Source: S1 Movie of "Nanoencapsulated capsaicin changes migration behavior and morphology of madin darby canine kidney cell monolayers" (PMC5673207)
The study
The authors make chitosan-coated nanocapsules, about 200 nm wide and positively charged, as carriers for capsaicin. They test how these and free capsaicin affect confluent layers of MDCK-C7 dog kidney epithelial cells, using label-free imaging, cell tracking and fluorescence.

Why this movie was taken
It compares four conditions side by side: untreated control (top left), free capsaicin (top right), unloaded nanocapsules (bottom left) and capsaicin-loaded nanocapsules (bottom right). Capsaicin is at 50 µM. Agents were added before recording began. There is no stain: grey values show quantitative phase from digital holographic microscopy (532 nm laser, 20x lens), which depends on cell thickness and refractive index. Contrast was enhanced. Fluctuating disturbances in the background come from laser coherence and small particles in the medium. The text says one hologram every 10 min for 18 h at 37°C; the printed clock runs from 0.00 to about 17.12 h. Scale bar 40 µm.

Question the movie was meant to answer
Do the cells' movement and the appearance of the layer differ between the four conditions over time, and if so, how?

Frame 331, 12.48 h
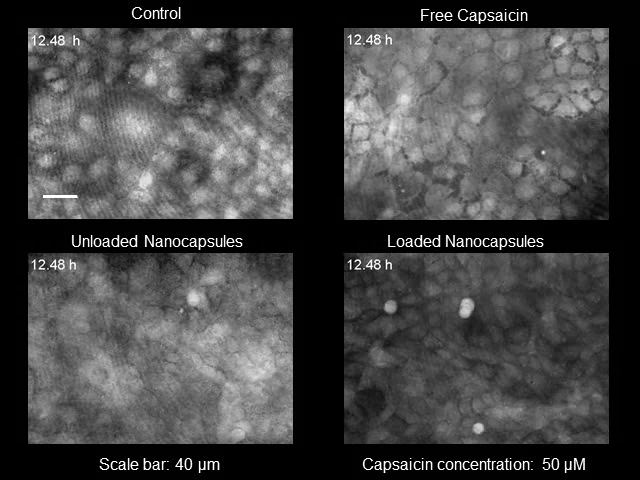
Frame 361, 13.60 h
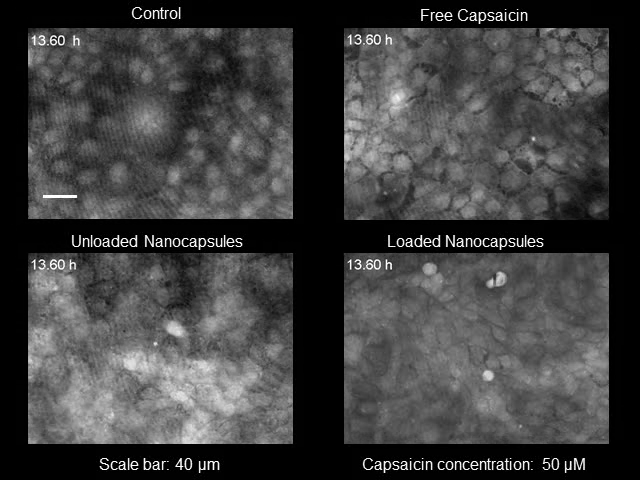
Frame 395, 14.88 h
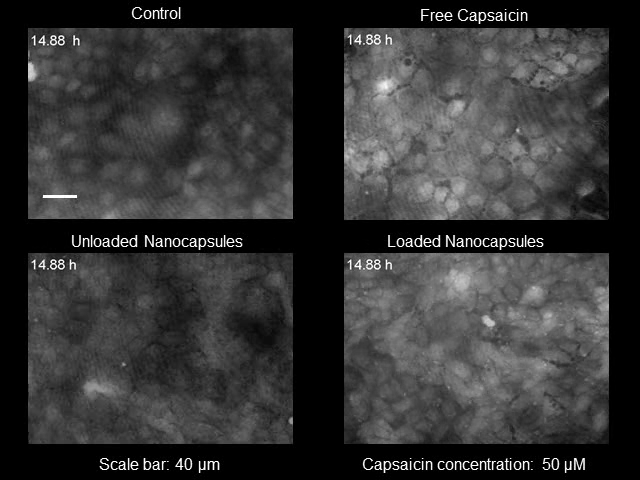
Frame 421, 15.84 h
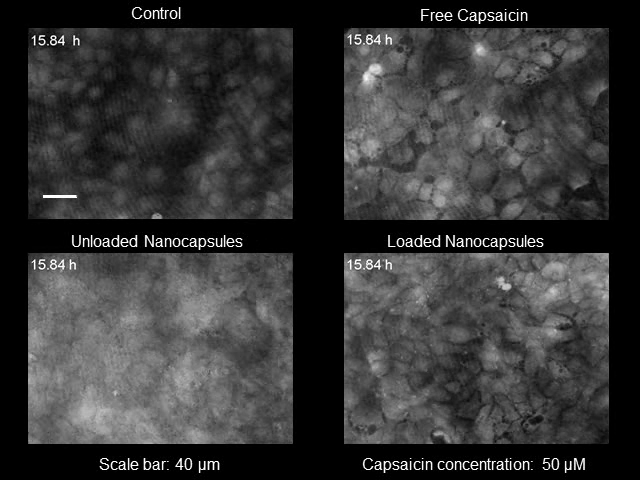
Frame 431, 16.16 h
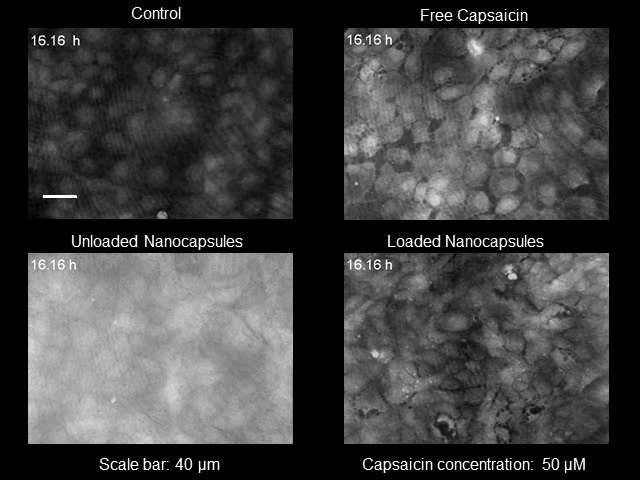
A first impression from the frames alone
Gaps precede round holes inside cells in both capsaicin layers; the holes may be internalised apical compartments. Seen: with free capsaicin, low-phase openings appear from about 6.6-7 h and round spots inside cells only from about 12.5-13.6 h. With loaded capsules, slits appear from about 13.4-14.2 h and holes from 15.36 h, including a thick-rimmed cell around a dark interior. Known: MDCK cells deprived of cell-cell contact accumulate large vacuolar apical compartments. Inference: lost contact could drive apical membrane inward, so the vacuoles would be a consequence of margin loosening rather than separate toxicity. Uptake-driven endosomal swelling or degeneration would also give holes. Some loaded-layer holes entered from outside the field, so the order there is insecure.

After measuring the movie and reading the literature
Cell holes follow gaps, but not only capsaicin
In one field of capsaicin-treated kidney cells, round dark holes appear inside a few cells hours after gaps open at cell edges, and one of the four holes followed from its start traces back to an edge opening; because one hole also forms in a layer given empty capsules, without a visible gap, neither the cause nor the nature of the holes can be told from this movie.

The claim that these holes are internalised apical membrane cannot be tested here: it needs apical, lysosomal and fluid-phase labels in optical sections, and the movie has neither stain nor depth. What can be checked is whether the holes exist, when they form and where they start.

Epithelial cells that loosen from their neighbours can draw membrane inward. In the free-capsaicin field, dark openings appear at cell margins around 6.4-6.9 h and round off at cell corners by about 8 h. Holes clearly enclosed by cell were seen only from about 12.6 h, in about two to four cells per frame examined. The best one is 7-8 um across, moves with its cell and lasts about four hours, which argues against fringe noise. So gaps come before holes in this field.

I followed four holes from their formation. One, in free capsaicin, starts as a dark opening in a beaded border at 11.4-12.3 h and is ringed by cell by 12.96 h. The closure measure supports this only modestly: it rises from 0.26-0.40 to 0.44-0.58, partly before the hole looks enclosed, and later drops to 0.34-0.38. A second appears beside a scalloped edge, source unresolved. The third, in the loaded layer, has a slit beside it first but was poorly tracked. Other loaded cells entered already holed. Most margin openings stay gaps and never become holes.

The fourth hole speaks against a capsaicin-only account. With unloaded capsules, a hole of 8-11 um forms in a bright cell at 8.5-8.8 h and remains at least until 11.2 h, with no open gap nearby. It is one cell, and the same group reports that unloaded capsules also open junctions, so hidden contact loss is not excluded. The control shows none, but its contours are blurred.

A trapped intercellular pocket is the leading reading, with low confidence. Apical compartments remain possible, since MDCK cells make them after calcium withdrawal. The giant vacuole known after actin disruption did not form in adherent cells. Capsule uptake cannot explain free capsaicin.

The source reports gaps at about 8 h and 13 h as tight-junction opening. Figures 1, 2, 3, 5 and S1.3 do not show or discuss the holes, and earlier 'dark spots' by the same group may include them. What is left is a small, unlabelled case of a known kind.

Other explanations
1. Internalised apical compartments (the first reader's idea): for, MDCK cells do this after calcium withdrawal, losing junctions within 6 h; against, no marker, these cells still sit in a layer, hole U starts at the lateral border; about 15%.
2. Giant macropinocytic vacuole after actin disruption: for, capsaicin alters F-actin in MDCK (abstract) and actin differs in the source; against, in the known case adherent cells did not form it; about 10%.
3. Endosomal/lysosomal swelling after capsule uptake: for, the hole in the unloaded layer; against, free capsaicin has no capsules yet has holes; about 15% overall, higher for the unloaded hole.
4. Trapped intercellular pocket, or an opening seen through or beneath the cell: for, the history of hole U; no depth data; about 40%.
5. Degeneration or ER swelling: for, late timing; against, hole U's cell persists about 4 h and the source reports MTT toxicity only at 200 uM; about 15%.
6. Unwrapping error or particle: against, holes move with cells and keep stable size over about 20 distinct images; about 5%.

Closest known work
Nearest: PMC13547361 (opened by passages): calcium withdrawal makes MDCK cells lose junctions, then internalise apical membrane into vacuolar apical compartments, live imaged with markers. Same order and cell type (MDCK-II there, C7 here); differs in trigger and markers.
PMC4429556 (opened by passages; Fig 5 image not seen): same group, cells, method and 50 uM; 'dark spots' from 9 h with capsaicin, none in the untreated control, read as tight-junction opening, also with unloaded capsules. Some of those spots could be the same structures.
PMC11542918 (opened by passages): giant macropinocytic vacuole after actin disruption in suspended cells, not in adherent cells.
PMC3832373 (abstract only): capsaicin reversibly opens MDCK junctions through cofilin/actin.
Left as new: a label-free, single-field description of enclosed holes after capsaicin, one with a border origin.

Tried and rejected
Curvature-based detector: missed plainly visible holes, discarded. Ring-contrast detector: marked some true holes (capsaicin 13.28 h, unloaded 8.96 h), missed many (capsaicin and loaded 16.16 h), could not separate margin beads from inner holes, and fired in the control at 4-6 h when a bright clump was present; not used for counts or absence. Unloaded values for frames 248-252 and the last capsaicin value (frame 451) in a check slipped off the hole and are ignored. Times printed in the a check montage are 0.16 h too low; times here follow the frame list. Counts in a check are by eye in one observer's view, not blinded. Rejected: that holes belong only to the capsaicin layers; that gap-to-hole closure is the shown general route.

